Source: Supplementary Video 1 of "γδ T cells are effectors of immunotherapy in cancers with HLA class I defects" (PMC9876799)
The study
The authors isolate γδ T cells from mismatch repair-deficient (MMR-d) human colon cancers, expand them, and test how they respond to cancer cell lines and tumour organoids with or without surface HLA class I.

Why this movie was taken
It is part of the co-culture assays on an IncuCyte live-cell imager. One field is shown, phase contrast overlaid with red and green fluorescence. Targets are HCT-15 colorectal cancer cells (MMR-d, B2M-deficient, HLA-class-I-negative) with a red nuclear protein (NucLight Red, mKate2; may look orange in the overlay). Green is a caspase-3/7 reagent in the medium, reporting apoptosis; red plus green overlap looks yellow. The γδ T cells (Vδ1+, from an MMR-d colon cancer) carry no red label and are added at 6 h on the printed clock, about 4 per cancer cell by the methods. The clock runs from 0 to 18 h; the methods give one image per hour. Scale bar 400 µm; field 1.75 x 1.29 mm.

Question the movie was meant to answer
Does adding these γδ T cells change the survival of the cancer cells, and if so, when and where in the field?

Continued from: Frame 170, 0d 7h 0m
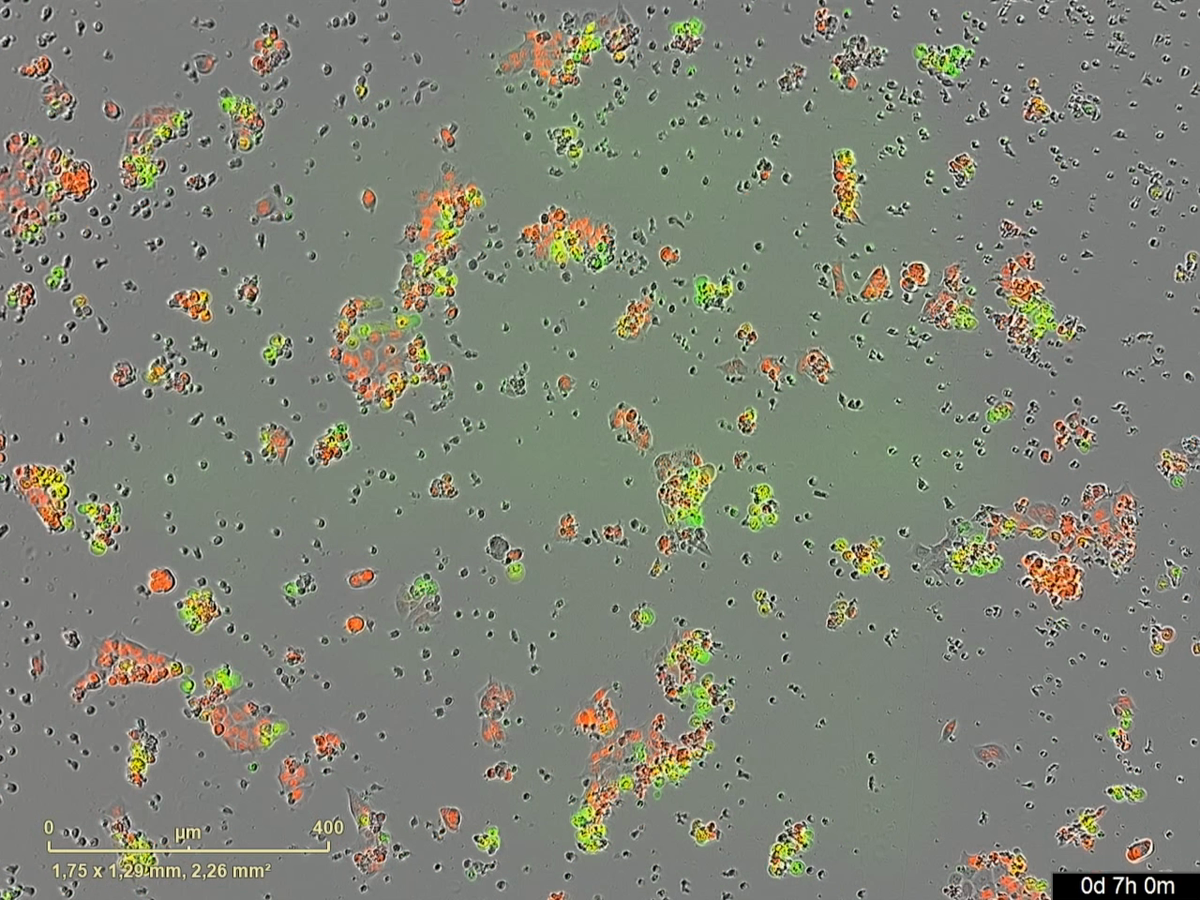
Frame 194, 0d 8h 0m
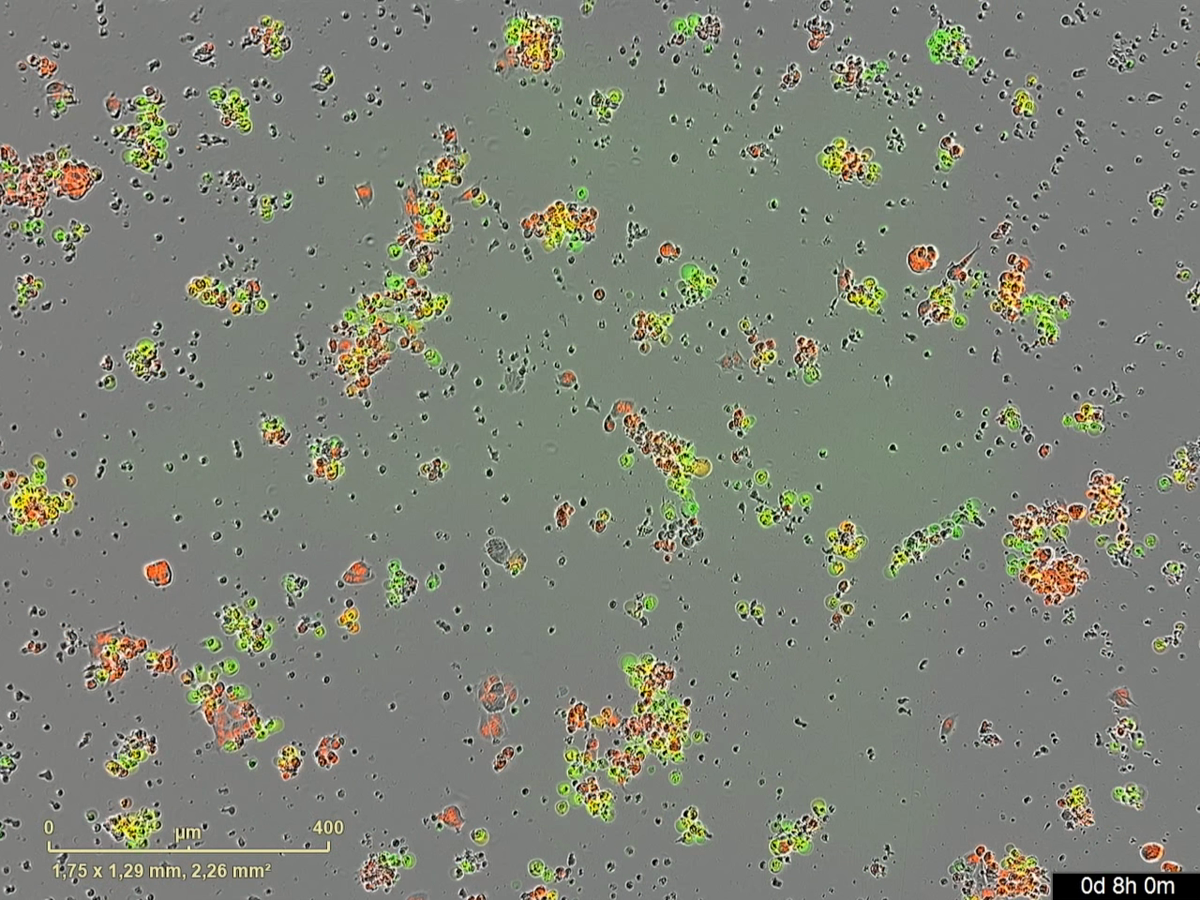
The γδ T cell attack has moved from the rims into the bodies of the islands. In the large island left of centre, the flat, caspase-negative core seen an hour ago has collapsed into a heap of round cells, many now caspase-3/7-positive. Executioner caspases cleave cytoskeletal and junctional proteins, so dying neighbours probably let go of each other and open inner cells to T cell contact. The left-edge island has likewise rounded up into cells carrying both signals.

Several caspase-positive strands and clusters, such as the one left of the right-hand clump, show little NucLight Red. Their cells look swollen and bubble-like, so membranes may be failing and nuclear protein leaking out, as in secondary necrosis.

Killing is still incomplete. One lower-left island keeps a flat, caspase-negative patch, and several isolated cells remain negative, while one nearby has just turned caspase-positive. Both refractile clumps stay mostly NucLight Red, perhaps because packing shields their interiors, though resistance is possible.

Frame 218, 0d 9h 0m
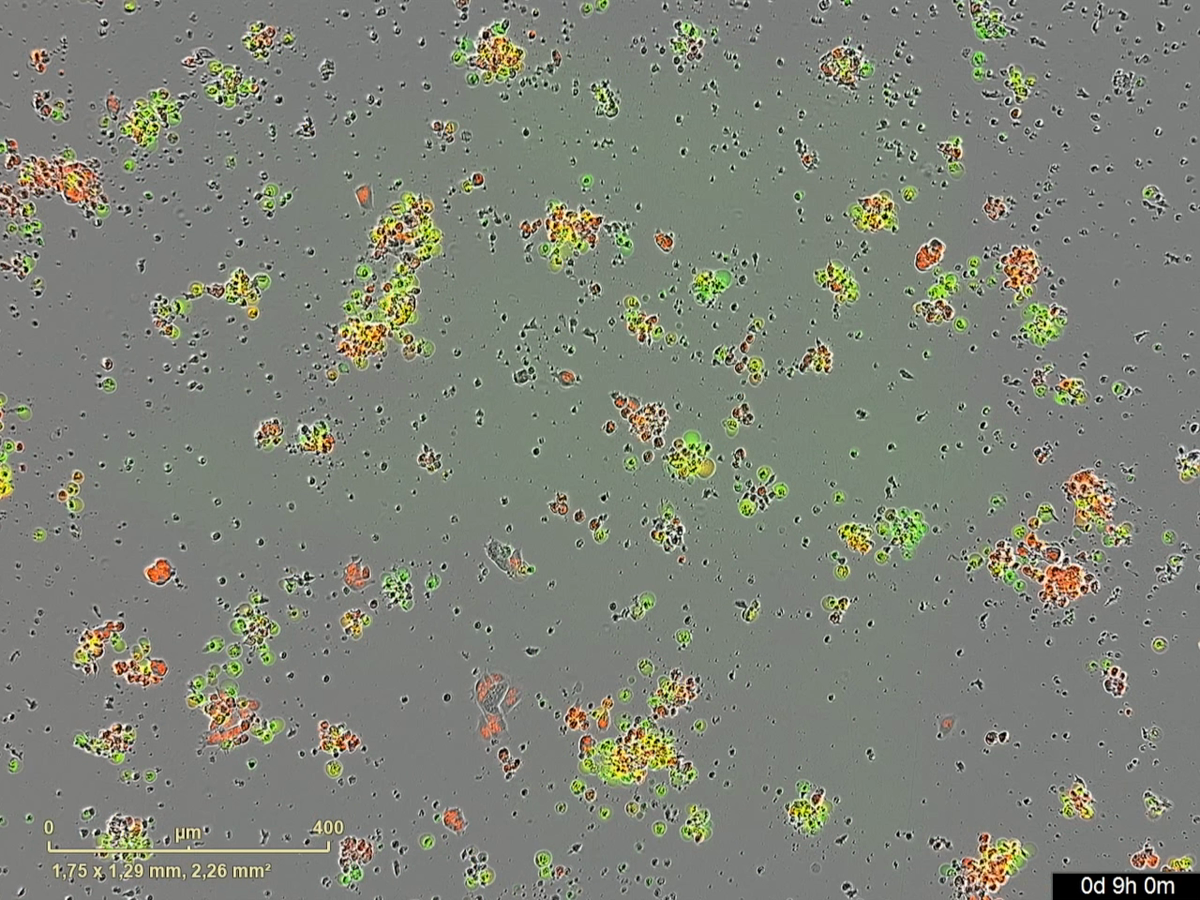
The dying HCT-15 islands are now losing their hold on the substrate and collapsing into compact balls, while caspase-3/7 activation spreads within them. The large island left of centre has drawn into two dense, joined heaps, and the lower central island has contracted around a core carrying both signals. The caspase-positive strand beside the right-hand clump has rolled up, and the central-right island has split into two balls. Caspase cleavage of focal adhesion and cytoskeletal proteins probably frees the cells, while remaining contacts, including those with T cells, hold them together. The left-edge island has shifted largely out of the field, so lost signal there is not clearance.

Survivors are fewer. The lower-left flat patch has narrowed, and the spindle cell near the right-hand islands is no longer recognisable. Yet several isolated cells and small groups remain caspase-negative. Left of the lower central island, one group of NucLight Red cells around a large, dim, vacuolated cell was compact just after T cell addition and has kept flattening, so its adhesion still works despite nearby killing. The right-hand clump stays mostly NucLight Red, so delayed access and resistance both remain possible.

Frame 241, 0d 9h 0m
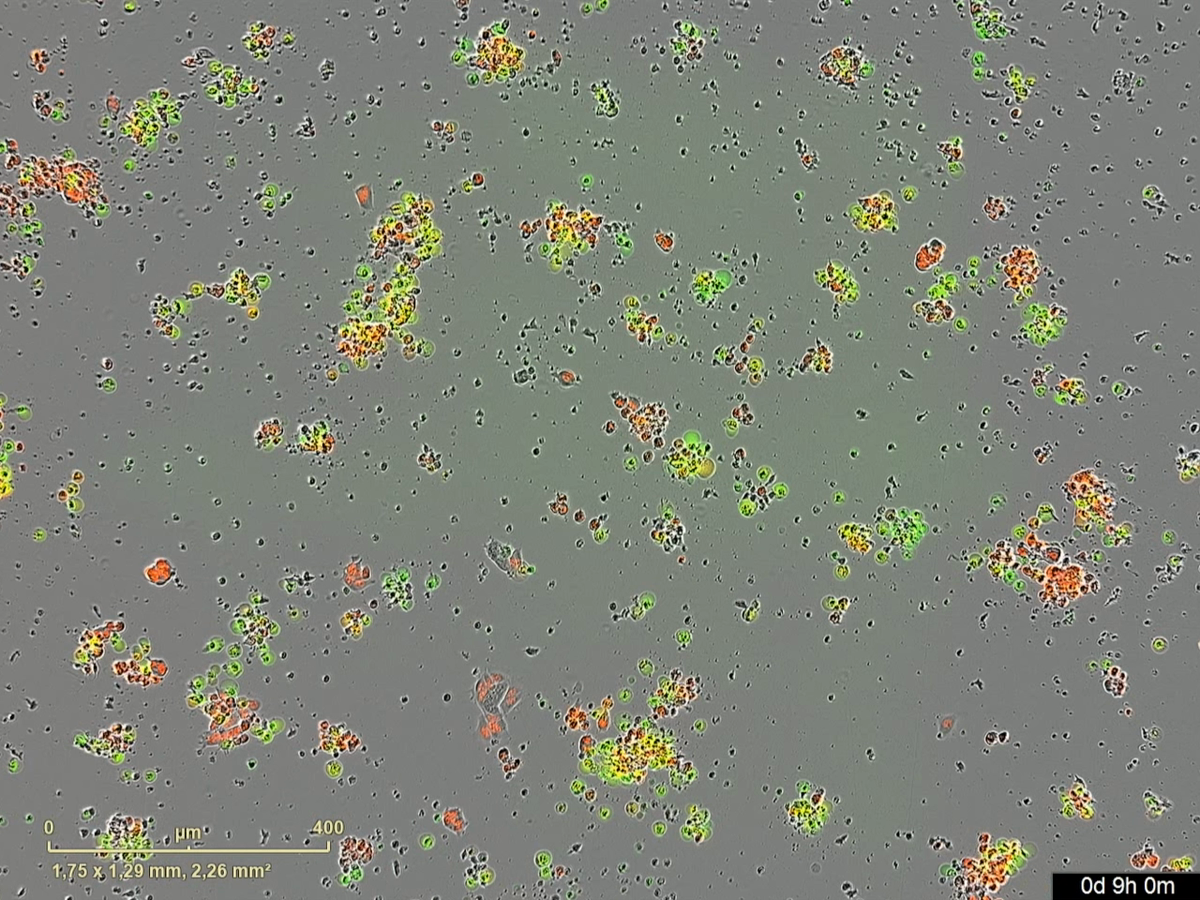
The γδ T cells and HCT-15 cells show no new behaviour here: the clock still reads 9 h, and every collapsed island, caspase-3/7-positive cell and scattered T cell keeps its place, because the same hourly image is held on screen. No biological time has passed, so the stillness does not mean that killing has paused, that the T cells have stopped moving or that the survivors are resistant.

The state at 9 h stands, three hours after T cell addition: most islands are rounded heaps with mixed NucLight Red and caspase-3/7 signal, while a few isolated cells and small groups, including the spread, vacuolated group left of the lower central island, remain attached and caspase-negative. The next hourly image can show whether those cells and the mostly NucLight Red right-hand clump turn caspase-positive, which would favour delayed T cell access over resistance.

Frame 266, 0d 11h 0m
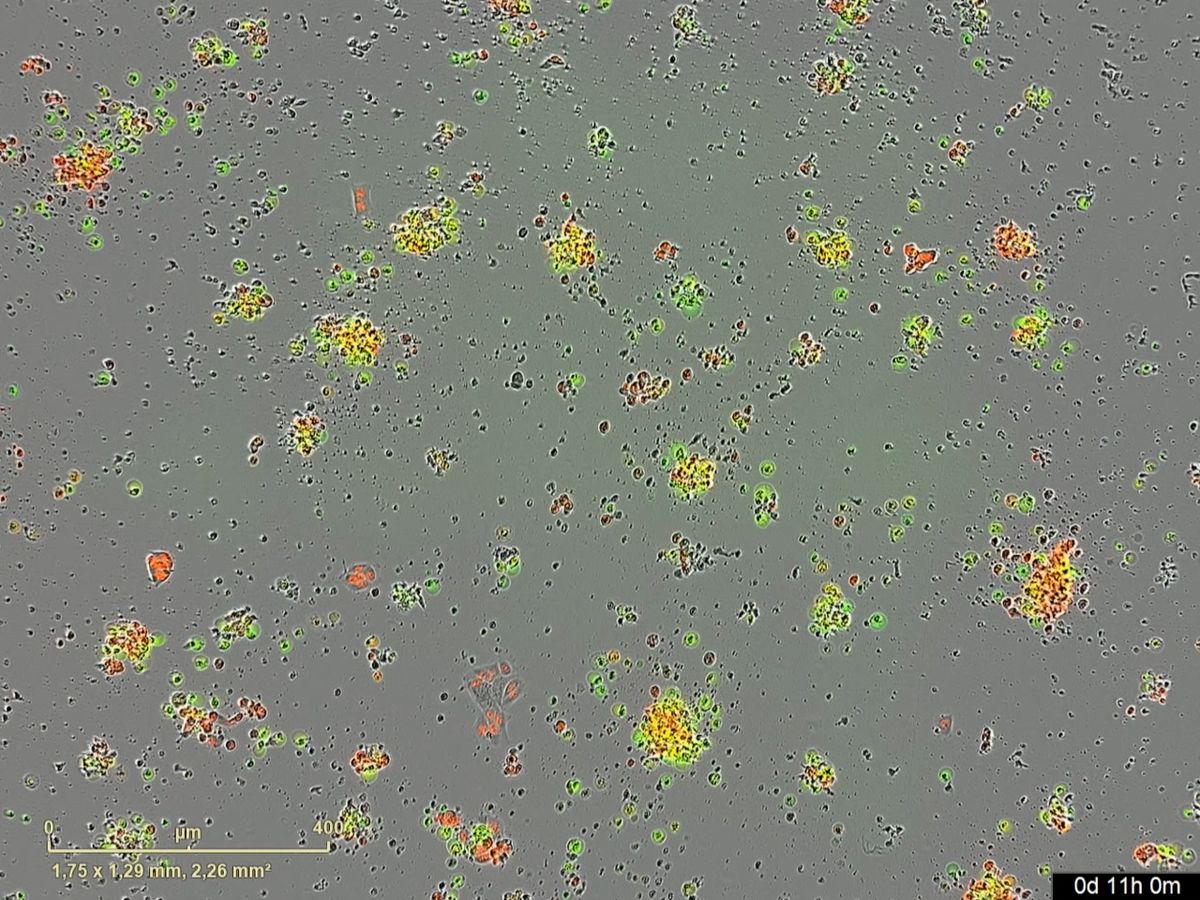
The HCT-15 aggregates are now joining one another, and γδ T cell killing reaches targets that had seemed spared, while a small adherent minority still survives. The right-hand clump, mostly caspase-3/7-negative at 9 h, fused by 10 h with neighbouring island remnants that already carried caspase signal, which is why the signal first sat in its upper part. By 11 h both signals run through much of one compact mass. The upper-left clump, merged with remains of the left-edge island, follows more slowly. Late caspase activation is plausible in both, but merging alone would mix the signals, so they cannot settle delayed access against resistance.

Elsewhere the two heaps left of centre have separated into distinct balls, and the lower central island has tightened into one. The lower-left flat patch was still spread at 10 h and has since mostly broken into small rounded bodies, a clearer case of delayed attack.

The vacuolated group left of the lower central island stays broad and caspase-negative, as do several isolated cells. Near the right-hand islands, a compact NucLight Red-bright group has opened into three lobes without clear caspase signal or flattening. Chance encounter or weaker recognition could explain these survivors.

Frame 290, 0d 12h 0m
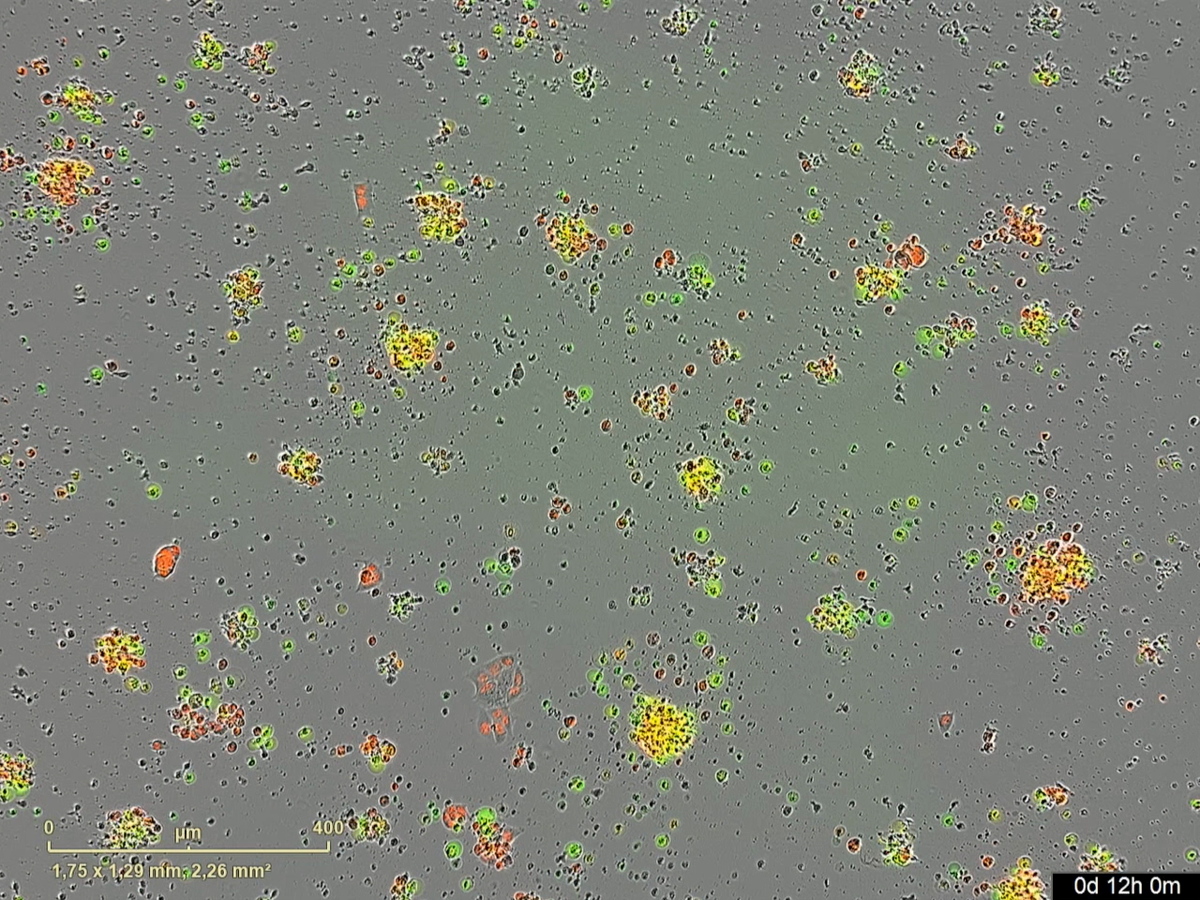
The HCT-15 heaps are now mostly loose, dying aggregates, and caspase-3/7 signal is still spreading through those that lagged. The upper-left clump, largely NucLight Red an hour ago, shows more mixed signal as it compacts, and the right-hand clump has rounded up. Delayed caspase activation would explain this, though both clumps have taken in dying island remains, so resistance of some cells is not excluded. The larger heap left of centre has tightened and shifted well to the right while nearby spread cells stayed put, so it has little grip left on the substrate. A caspase-positive ball has also appeared at the lower-left edge, probably by drifting in, so heap counts are no longer a measure of local killing.

The adherent minority persists. The vacuolated group stays spread and caspase-negative, and a compact group of several NucLight Red cells to its far left has elongated, which suggests active adhesion. By contrast, the lobed group near the right-hand islands has rounded up again as a dying ball moved against it. It shows no clear caspase signal, so its fate is open.

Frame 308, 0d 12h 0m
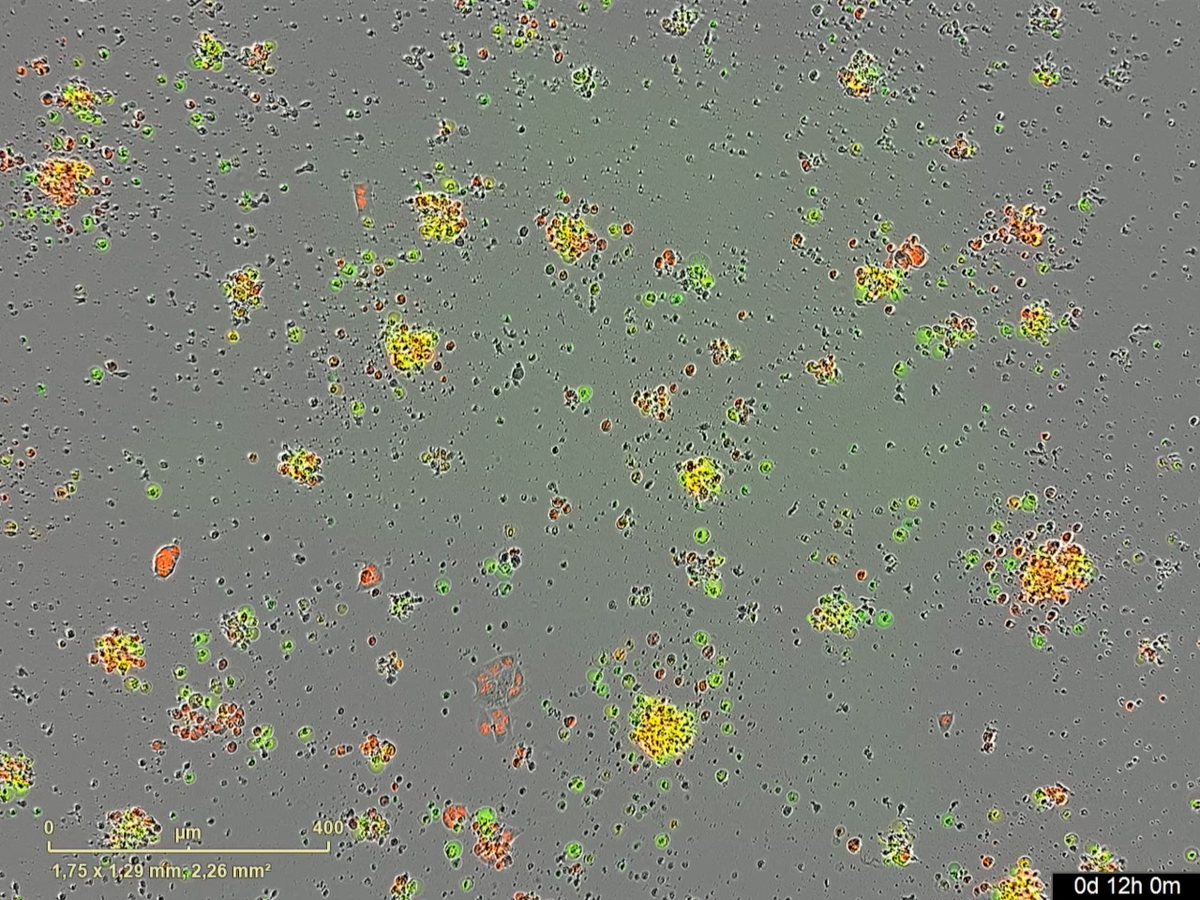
The γδ T cells and HCT-15 cells show no new behaviour here: the clock still reads 12 h, and every aggregate, caspase-3/7-positive cell and scattered T cell keeps its place, because the same hourly image is held on screen. No biological time has passed, so the stillness does not mean that killing has slowed or that the survivors are safe.

The state six hours after T cell addition therefore stands: most cancer cells sit in rounded aggregates carrying both NucLight Red and caspase-3/7 signal, while the vacuolated group, the compact far-left group and a few isolated cells remain caspase-negative. The rounded, NucLight Red-bright group touching a dying ball near the right-hand islands is still unresolved. In the next hourly image, caspase activation within it would favour T cell attack, although fusion with the ball could give the same mixture of signals.

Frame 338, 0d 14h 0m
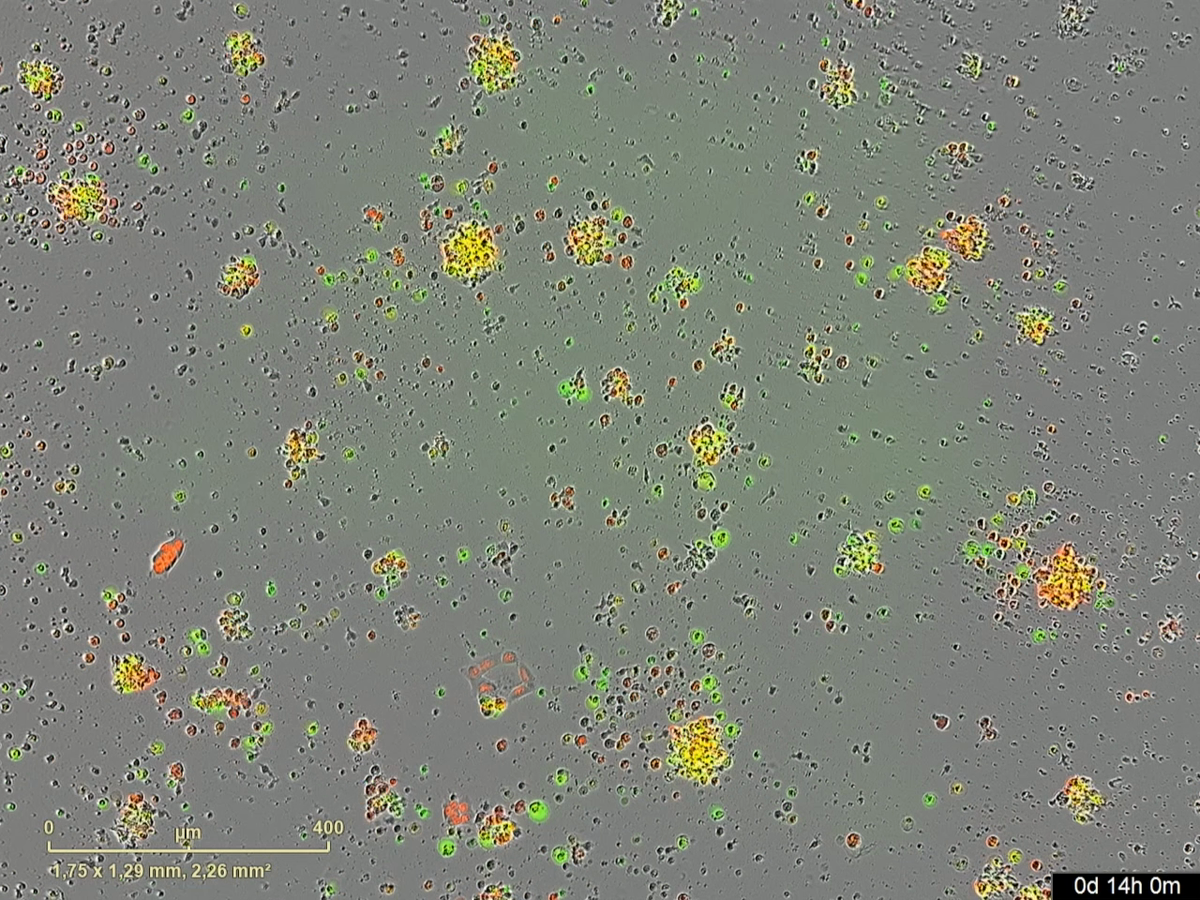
The γδ T cell culture is now losing the adherent HCT-15 minority too, mostly within the last hour. The clearest case is the vacuolated group: at 13 h the cells at its lower end lay flat, with four NucLight Red nuclei and no caspase-3/7 signal, and by 14 h they have collapsed into a compact, caspase-positive heap. Several isolated cells also spread at 13 h have gone the same way. The elongated cell above the heaps left of centre has given way to a small rounded NucLight Red cluster, the small angular cell at lower right has rounded, and the cell above and left of the vacuolated group has been replaced by a rounded cluster carrying both signals, though drift is possible there. These losses favour delayed attack over stable resistance.

The rest of the vacuolated group stays spread and caspase-negative as a ring of NucLight Red cells around a smooth centre. That centre still holds scattered granules, so it is probably one very thin, poorly labelled cell. The compact far-left group also stays attached and negative.

The bright group near the right-hand islands had joined the dying ball by 13 h. The two heaps left of centre had also merged into one by then, so dying aggregates still stick together on contact.

